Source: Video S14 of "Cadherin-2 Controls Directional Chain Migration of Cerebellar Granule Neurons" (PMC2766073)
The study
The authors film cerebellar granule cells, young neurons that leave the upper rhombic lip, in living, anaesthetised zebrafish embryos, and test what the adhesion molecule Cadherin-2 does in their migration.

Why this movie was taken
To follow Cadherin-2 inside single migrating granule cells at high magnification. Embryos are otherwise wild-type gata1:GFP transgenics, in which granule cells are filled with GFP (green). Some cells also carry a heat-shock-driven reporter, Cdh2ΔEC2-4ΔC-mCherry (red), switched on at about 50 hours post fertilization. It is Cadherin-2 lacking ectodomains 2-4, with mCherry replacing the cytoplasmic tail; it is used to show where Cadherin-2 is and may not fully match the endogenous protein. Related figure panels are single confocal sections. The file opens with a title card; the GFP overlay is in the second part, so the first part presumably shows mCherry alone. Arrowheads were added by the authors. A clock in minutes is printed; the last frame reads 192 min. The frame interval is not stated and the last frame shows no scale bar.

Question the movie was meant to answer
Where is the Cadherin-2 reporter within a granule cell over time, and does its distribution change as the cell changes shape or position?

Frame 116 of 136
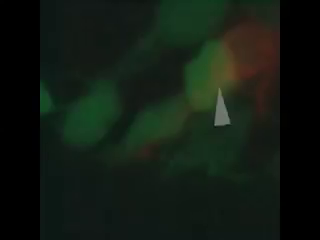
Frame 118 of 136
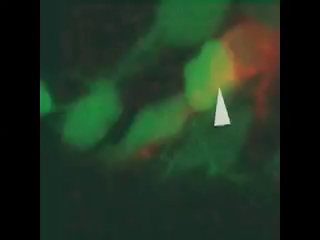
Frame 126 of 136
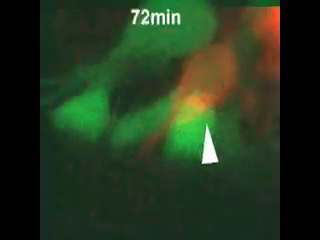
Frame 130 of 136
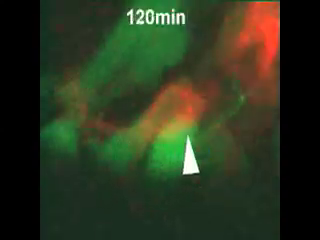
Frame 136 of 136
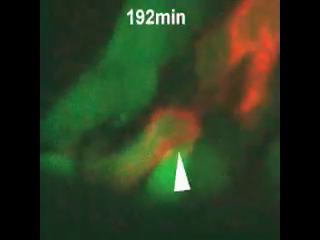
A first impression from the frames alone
The Cadherin-2 band follows the border with a neighbour that has no detectable reporter, then shifts forward. Frames: from 132 min the reporter forms a band on the flank facing the bright GFP cell, and by 168-192 min a patch lies farther forward on the process side. At 132-144 min the patch is enriched in mCherry but not in GFP (notes), so cytoplasmic volume does not explain it. The opposite flank and rear rim stay labelled but weaker. Established knowledge: the outermost ectodomain kept in the reporter can bind cadherin on another cell, and another film of this study shows photoconverted clusters moving along the cell edge to the front. Inference: the contact may act as a track on which cadherin flows forward, with the neighbour's endogenous Cadherin-2 as its partner.

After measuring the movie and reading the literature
Cadherin reporter hugs a neighbour, then moves forward
In one migrating fish neuron a cadherin reporter was brightest on the side facing a neighbouring neuron for about 50 minutes and its bright patch then lay farther forward, as the authors already describe in this movie's caption and Figure 9.

What could not be tested comes first: no movie here removes the neighbour, shows the interface in depth, or separates surface from internal reporter. Everything below rests on one followed cell.

What is seen. In that cell the Cadherin-2 reporter is brightest on the flank facing a bright GFP-filled granule cell at 4 of 10 time points (108-144 min), second at 3 (156-180) and unremarkable at 3 (84, 96, 192). The flank is 1.5 to 2.0 times the neighbour-free flank at 120-156 min but 1.1 to 1.3 times afterwards. At 132-156 min GFP does not rise there, so extra cytoplasm is not the cause; at 120, 168 and 180 min it does rise. The brightest pixels lie forward at 84-96 min, central to rearward at 108-144 min and forward again at 156-192 min, with a step back at 180 min, always on the neighbour's side. So the band and the forward shift are real in this cell, but the band starts before 132 min and fades. That the neighbour carries no reporter rests on one time point beside a flat, noise-free patch.

Repeats. None independent, in four other movies. S11 is the wider view of the same cell; its second reporter cell is inconsistent. In S15 one photoconverted cluster gains about 7-8 px on the soma centre, with a dip at 15 min, and no GFP cell lies against that edge at most times.

Meaning. A lateral junction whose cadherin is redistributed as the cell advances is the best reading, about 55%. A Golgi or secretory pool swinging round the nucleus is the main rival, about 30%: the red peak lies 7-10 px inside the edge on both flanks and the authors warn about Golgi signal. Wild-type centrosomes sit mostly at the leading edge (66%, n = 56, Fig 8G), a weak point against it. My membrane-RFP width control failed. The contact as a track, with the neighbour's Cadherin-2 as partner, is untested; the reporter was designed for cis but not trans dimers.

Novelty. None in the observation. This movie's caption says the clusters 'concentrate along the lateral cell wall in close apposition to the neighboring GFP-expressing GC'. Fig 9E-K shows contact clusters, front/rear counts and this neuron's relocation; Fig 10 gives transport and a model. Only the track idea is left, with little behind it.

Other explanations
(1) Golgi/secretory pool swinging round the nucleus, about 30%. FOR: heat-shock-driven membrane protein; compact patch at 108 min; patch moves front-rear-front; the paper warns of reporter in the Golgi. AGAINST, weakly: elongated band at 132-156 min; the paper's wild-type centrosomes lie at the leading edge in 66% and at the rear in 9% (n = 56, Fig 8G), whereas the patch is rearward at 108-144 min. No Golgi or centrosome marker is in this cell, so it is untested.
(2) Nucleus displaced, soma rotation or focus change in a single section, about 10%. FOR: cell rounds at 96-108 min. AGAINST: GFP does not rise in the band at 132-156 min.
(3) Bleed-through or blur from the bright neighbour: below 5% at 132-156 min (neighbour core red 35 against band peaks above 200 at 156 min; one time point only); not excluded at 168-180 min.
(4) Trans-binding to the neighbour's Cadherin-2 versus cis recruitment by the cell's own: authors designed the reporter for 'weak cis- but not trans-dimerization'; co-IP with full-length Cadherin-2 shows binding but does not tell cis from trans. Cis is favoured by design; untested here.
(5) Track: in S15 the cluster moves forward with mostly dim GFP (about 14-40) just outside at most times. An unlabelled partner remains possible.

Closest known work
Nearest opened paper: PMC2766073, the source itself: same cell, same contact enrichment and relocation. Left as new: only the untested track/partner inference. PMC5055392 (opened, keyword passages): Cadherin-2 needed cell-autonomously for collective facial motor neuron migration, using a dominant-negative; no reporter relocation in the passages seen. PMC8265563 (opened, keyword passages): review of junctions in collective migration; it lists Peglion 2014, 'Adherens junction treadmilling during collective migration', which I did not open. PMC5002984, PMC10630928 (openings only): Arf6/Arf4 and N-cadherin trafficking in cortical neurons, relevant to the vesicular rival. PMC4522564 (opening only): interneurons on N-cadherin.

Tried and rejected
Membrane-RFP width control in S6 failed: widths of 17-25 px come from crowded lines crossed obliquely, so no comparison with the S14 band is claimed. S15 re-expressed from a check: the cluster-to-soma-centroid distance is 19, 20, 12, 18, 22, 26, 26, 27 px at 5-40 min, so most of the 22 px absolute advance by 35 min is shared with a 15 px soma shift; the net gain is 7-8 px with a dip at 15 min; cluster size is only 4-69 px. S11 as an independent repeat (same cell). S11 second-cell rims at 120-156 min (mask inradius 4-5 px). SE/NW ratios at 84-108 min (no distinct NW rim at 96 and 108, broad at 84). Neighbour red at 132 min (arrowhead) and 168-192 min (0-4 px). x12 contrast panel. Micrometre conversion (no scale bar). By-eye matching of Fig 9H-K to movie times, not measured and not claimed.

